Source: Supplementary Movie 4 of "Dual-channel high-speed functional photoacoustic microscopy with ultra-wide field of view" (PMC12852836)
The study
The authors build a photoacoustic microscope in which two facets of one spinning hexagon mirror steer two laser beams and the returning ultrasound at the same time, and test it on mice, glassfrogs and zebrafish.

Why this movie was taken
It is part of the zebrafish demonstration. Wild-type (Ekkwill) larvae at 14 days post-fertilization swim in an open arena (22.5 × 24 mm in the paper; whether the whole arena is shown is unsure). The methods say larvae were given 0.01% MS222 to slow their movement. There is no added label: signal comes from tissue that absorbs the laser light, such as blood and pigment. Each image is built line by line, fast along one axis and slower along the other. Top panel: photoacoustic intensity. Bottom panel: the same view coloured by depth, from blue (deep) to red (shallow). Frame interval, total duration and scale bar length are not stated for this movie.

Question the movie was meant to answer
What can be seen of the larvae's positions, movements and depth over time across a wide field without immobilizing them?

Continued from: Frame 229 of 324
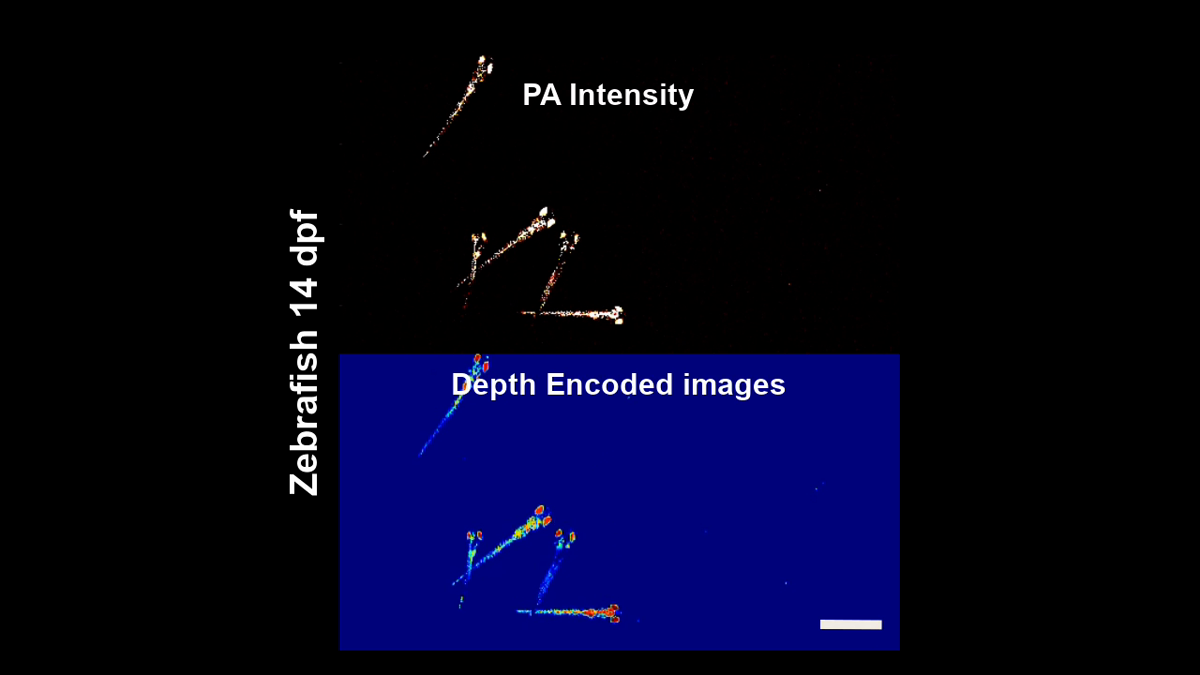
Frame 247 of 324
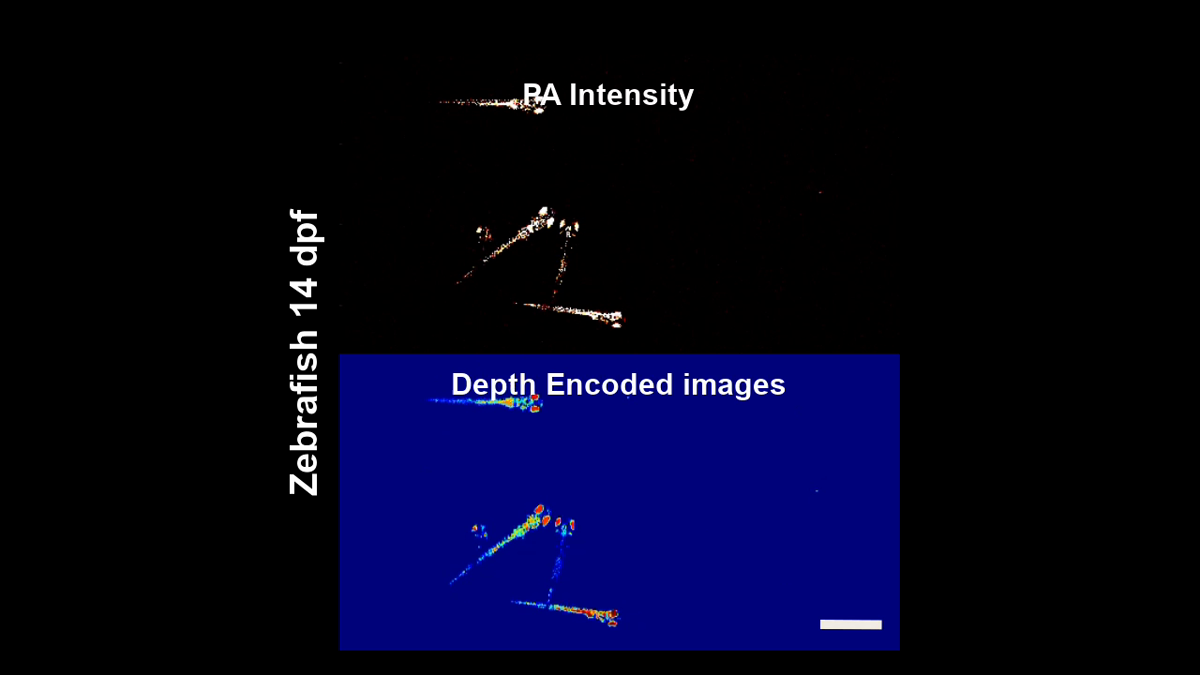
The far-corner larva moves inward along the arena edge by about half a body length, most likely by weak swimming. Its body swings from facing the edge to nearly parallel with it, partly back, then fully parallel, while its head keeps stepping the same way. Asymmetric tail or fin strokes could do this, but no bend is caught. The backswing coincides with a change in detection elsewhere, and comparing every second view leaves a turn of only about 20°, so part of the rocking may be tied to alternate scan passes; the advance of the head is firmer. Its trunk ends shallower, suggesting a slight rise or level-off, or just stronger signal.

The newcomer's tail-first drift stops, and its eyes edge slightly back alongside the central larva's head as its body straightens a little from its former slant. Meanwhile the edge larva yaws steadily by under 10°, its tail moving the same way. Shared water flow or light contact could link them, as could independent fin strokes.

The newcomer's trunk now persists when that of the larva by the central tail vanishes, so their detection losses are not always shared. The central larva stays parked.

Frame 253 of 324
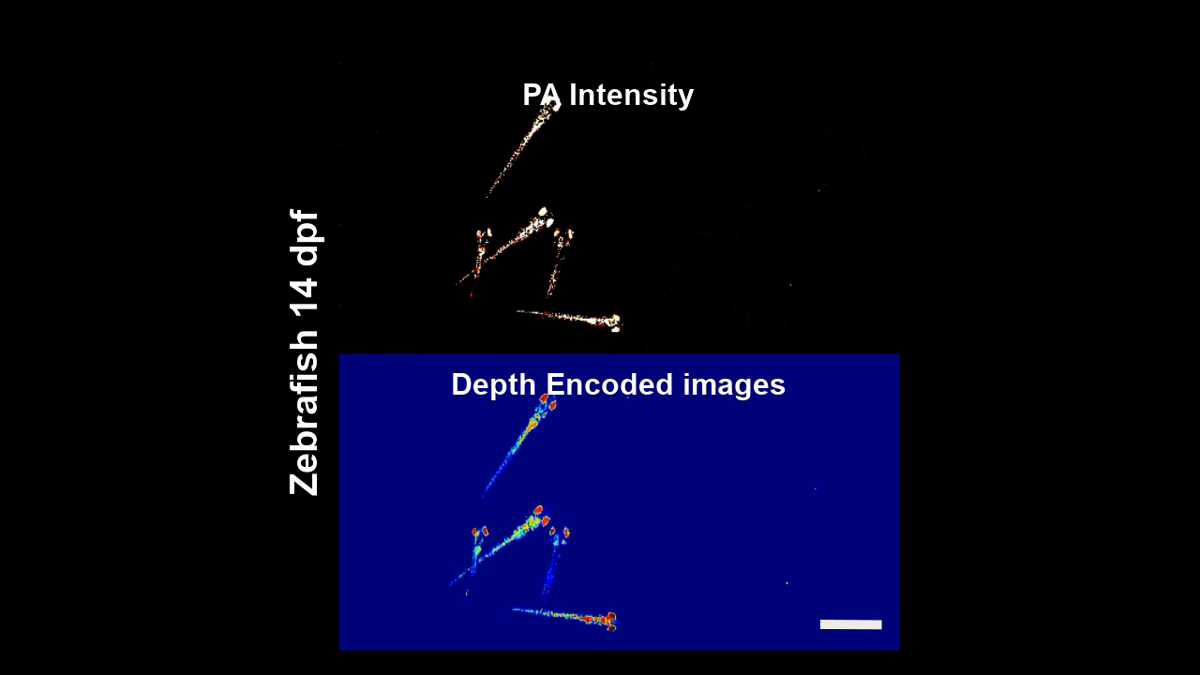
The far-corner larva's heading swings back toward the arena edge in one step: its head moves on slightly while its straight tail sweeps inward through about 55°. A one-sided trunk contraction could pivot the body this way, with weaker fin strokes or drift as alternatives, but no bend is caught and only a single view separates the two headings.

The swing is part of a regular alternation: since it entered, this fish has changed heading in the opposite sense at every successive view, in step with the coming and going of the trunk and shallow eyes by the central tail. Fully spontaneous turns would hardly keep that rhythm, so alternate scan passes, or water they stir, probably shape it. Its head meanwhile advances in one direction through consecutive views, which argues against views shown out of order. The newcomer's slight retreat, which clears its tail from the edge larva's in projection, follows the same alternation.

The edge larva yaws only a few degrees, and its trunk maps deeper while its eyes remain shallow, from either slight pitching or weaker signal. The central larva remains parked.

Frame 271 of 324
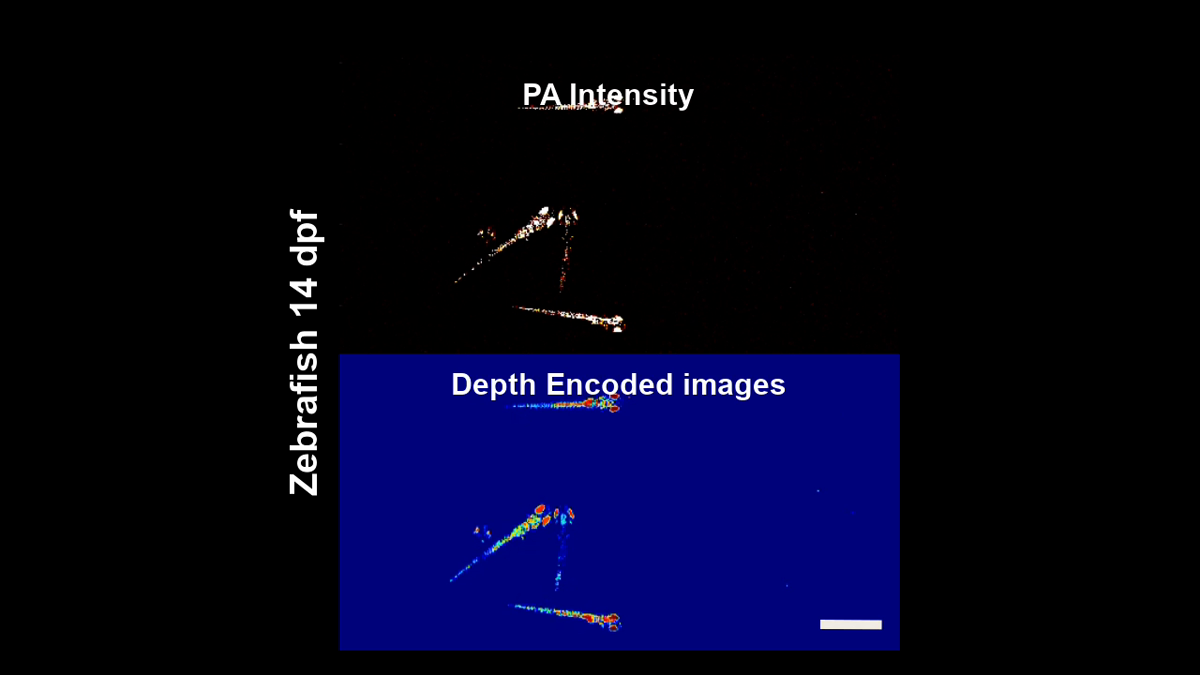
The far-corner larva is moving head first again, probably under gentle asymmetric tail or fin strokes. Its head advances by more than half a body length alongside the arena edge in shrinking steps, while its straight body yaws through roughly 55° in one direction until it lies parallel with that edge. Compared between like views the turn is nearer 25-35°, since alternate views carry part of the swing. Passive gliding could contribute; no bend is caught. Its trunk maps shallower, suggesting a slight rise, leveling off or stronger signal.

The newcomer also inches steadily eyes first past the central larva's head while its body straightens. Its tail briefly meets the edge larva's tail in projection, then clears it, with no strong reaction from either fish.

Meanwhile, the larva by the central tail loses, regains and again loses its trunk, its eyes barely moving. Both forward movements continue across these detection changes, so they look real. The central and edge larvae stay essentially parked.

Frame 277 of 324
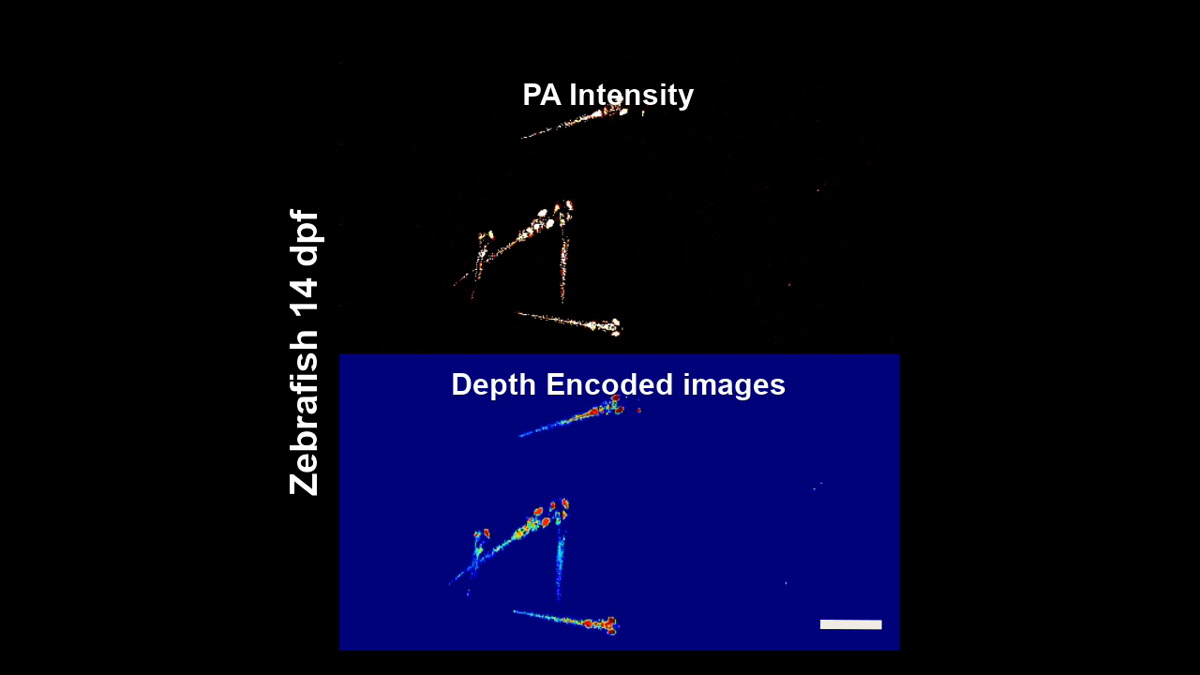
The far-corner larva turns partly back toward the arena edge: its head stays nearly in place while its straight tail swings inward by about 15-20°. Gentle one-sided fin or tail strokes, or passive yaw under MS222, would suffice, and no body bend is visible. Its rear trunk, shallow before, now maps deeper, from a slight tail-down pitch or simply weaker signal. A small shallow spot about a fifth of a body length ahead of its head is probably a duplicated eye at the same image seam seen earlier beside the edge larva.

This backswing again coincides with the return of the trunk and shallow eyes of the larva by the central tail, as expected if alternate scan passes shape it. The newcomer, however, keeps going: its eyes move slightly further forward past the central larva's head and its body straightens, so its advance is not just part of that alternation.

The edge larva's slight sideways shift matches its usual offset between alternate views, and the central larva remains parked despite two close neighbours.

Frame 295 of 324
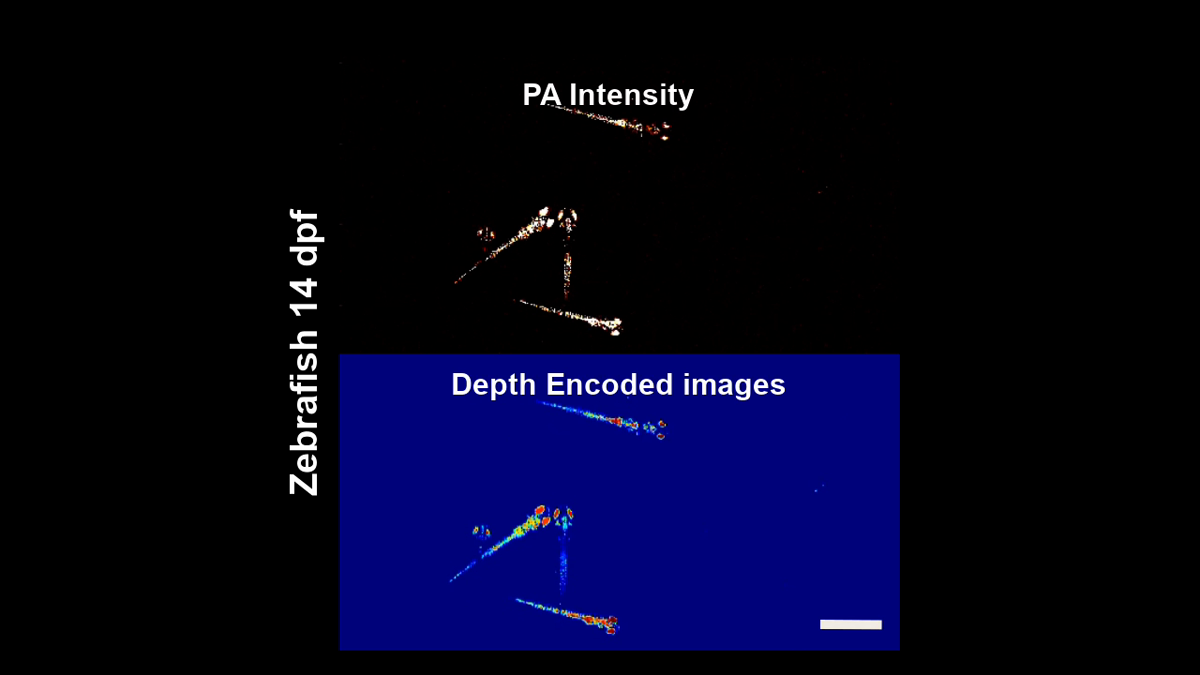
The far-corner larva turns away from the arena edge and moves forward, probably through a brief one-sided trunk contraction and tail stroke. It first wavers, its straight tail swinging inward by roughly 10° so that it again points more toward the edge. Then, in one step, its heading changes by almost 40° toward the interior while its head advances by about a quarter of a body length, once the extra length added at the image seam is discounted. No bend is caught, and the sharp break behind the now fainter head lies on that seam, so it does not show motion or a bent body.

The newcomer tilts, straightens and slips a little tail-first, its tail again meeting the edge larva's tail in projection before clearing it. The edge larva yaws slowly by about 5-8°, a trend that began before this overlap, so contact need not drive it.

The far-corner larva's swings still follow the coming and going of the trunk by the central tail. Alternate scan passes may therefore exaggerate its back-and-forth turning. The central larva remains parked.

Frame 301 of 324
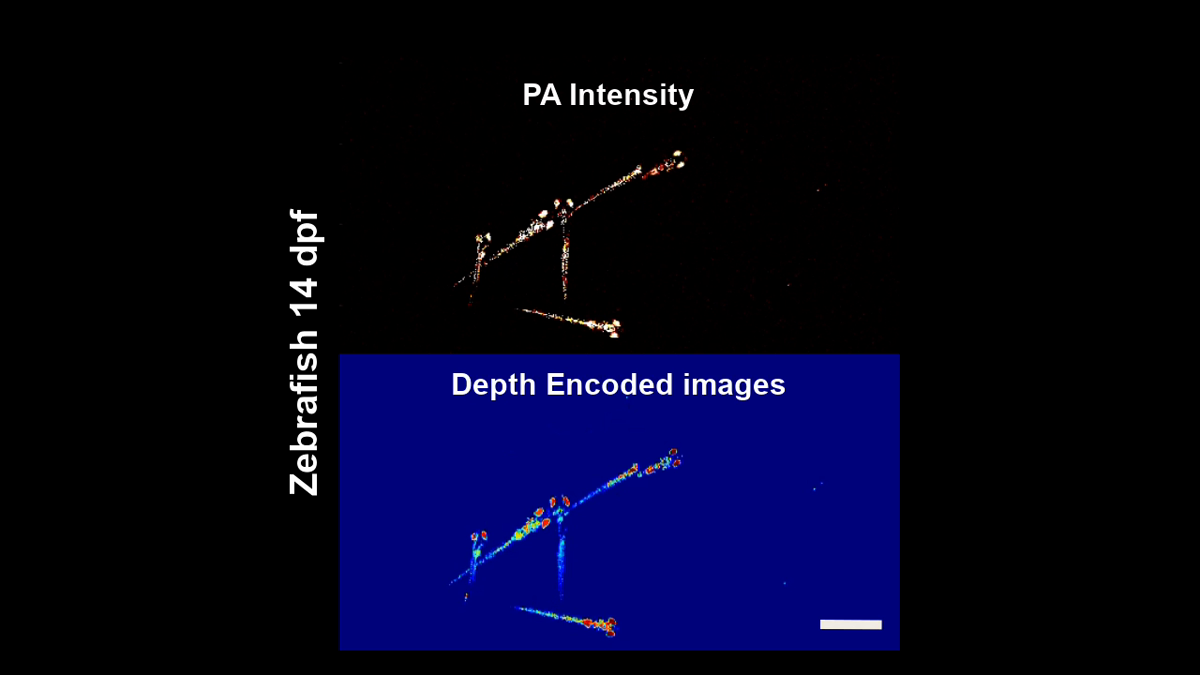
The far-corner larva swings back toward the arena edge: its straight body yaws by about 45°, undoing the previous turn, and its tail sweeps inward until it meets the newcomer's head in projection. Its head shifts inward by about a quarter of a body length, largely sideways to the new heading, so this is not simple forward swimming. A one-sided trunk contraction could drive the pivot, but no bend is caught. The trunk and strong shallow eyes of the larva by the central tail return in the same view, so the alternation between scan passes, or water stirred by it, remains a serious alternative.

The break behind the far-corner larva's head keeps almost the same place along one image axis despite the new posture, as a fixed seam between image parts would.

The newcomer moves slightly eyes first, its tail clearing that of the edge larva, which yaws only a few degrees. Neither it nor the parked central larva visibly startles at the approaching tail.

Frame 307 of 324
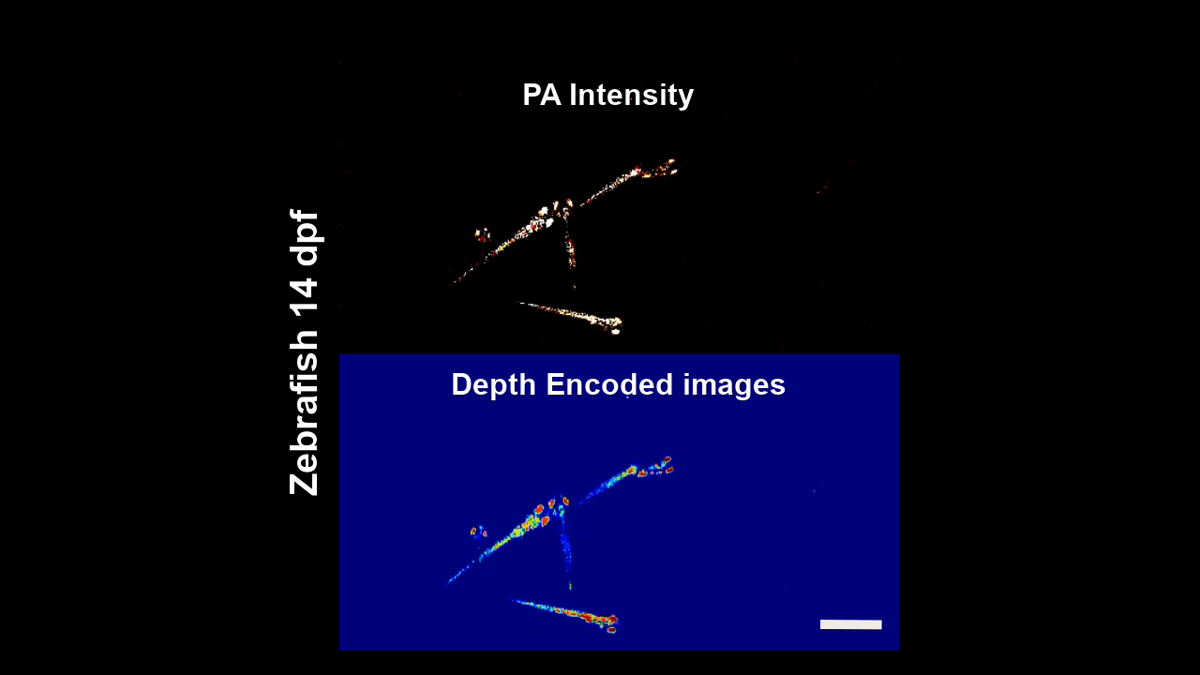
The far-corner larva stops its back-and-forth turning and holds its heading within a few degrees. Its head slips back slightly, while its detected tail shortens until it clears the newcomer's head. A small drift plus a tail lost to weak signal or pitch explains this better than a stroke. Head and trunk now meet at a kink, but the break stays in place, so this is probably the seam rather than a body bend.

The larva by the central tail loses its trunk again and its eyes weaken, without the usual swing in the far-corner fish. The alternation of views therefore does not force that fish to turn every time.

The newcomer pivots about its head by roughly 5–8°, its patchily detected tail moving toward the edge larva's head side, as weak fin strokes or passive yaw under MS222 could produce. The edge larva's slight sideways shift is its usual offset between alternate views. Its trunk maps shallower and one eye merges with the trunk outline, hinting at a rise or slight roll, or only changed detection. The central larva stays parked.

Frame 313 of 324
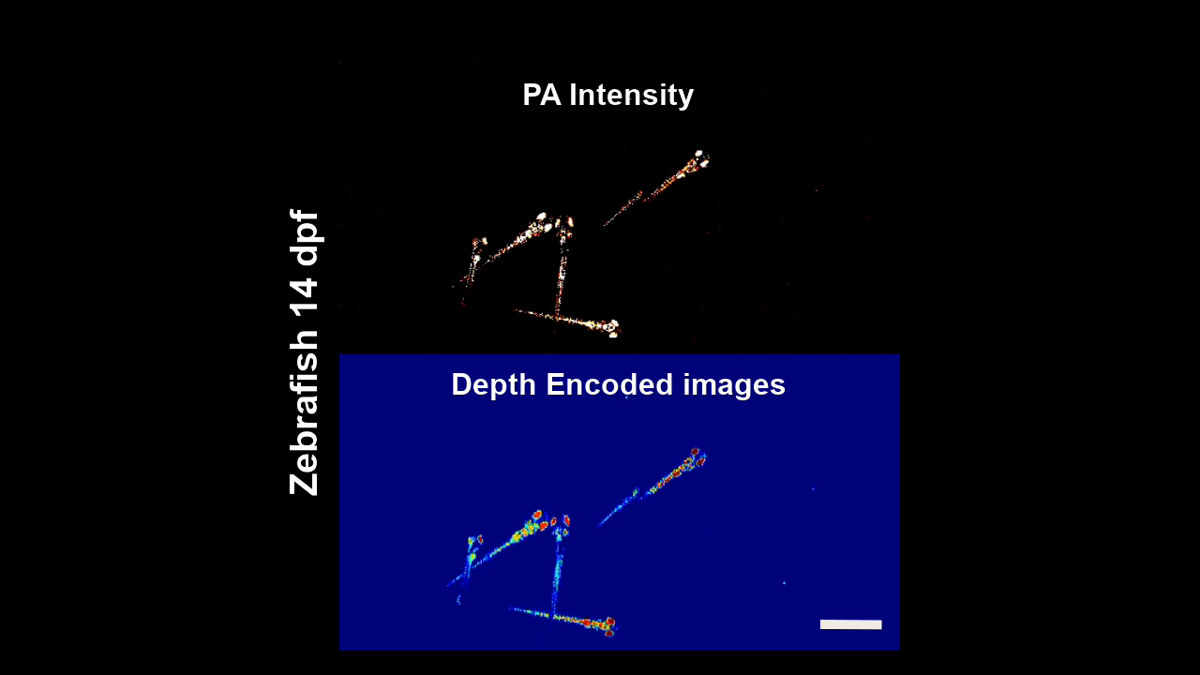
The far-corner larva advances head first by about a quarter of a body length, in a single step between views. Its head and tail realign into a nearly straight body pointing slightly more toward the arena edge. A short tail stroke and glide would do this, but no bend is caught. A break crosses its mid-body at about the same image position as before, supporting a fixed seam. Its small swing again coincides with the trunk by the central tail returning, so alternate scan passes may contribute.

The newcomer slips tail-first and yaws by roughly 12°, its fully detected, deep-mapping tail crossing the edge larva's in projection; contact is uncertain. The central larva and the one by the central tail shift the same way by a few hundredths of a body length, slightly more than their usual alternation, suggesting shared water flow or a small image shift; the newcomer moves further. The edge larva stays within its usual offset between alternate views. Its two eyes are again separate, weakening my suggested roll. The central larva still shows no startle or bend.

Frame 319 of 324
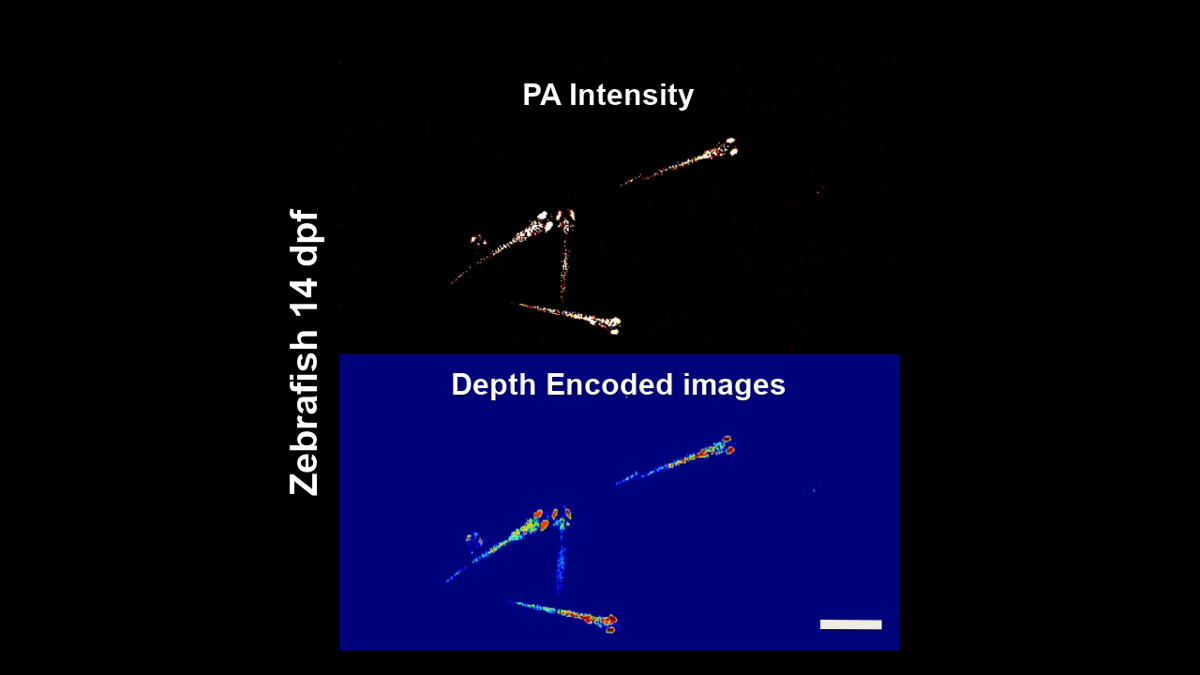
The far-corner larva keeps moving head first, by roughly another 0.3 of a body length, and its straight body yaws about 15° away from the arena edge, closer to parallel with it. A weak tail stroke followed by a glide would explain this, but no bend is caught. The turn again coincides with the loss of the trunk by the central tail, so alternate scan passes could exaggerate it. The forward progress is firmer, because it continues through two such detection switches. The break, now nearer its tail, keeps its image position, as a fixed seam would.

The newcomer inches eyes first and straightens, its tail clearing the edge larva's. Its trunk maps deeper, from a slight tail-down pitch or weaker signal.

The edge larva yaws only 2-3°. One eye again merges with its trunk outline as the trunk by the central tail vanishes, as at frame 307, so changing detection explains this better than a roll. The central larva remains parked.

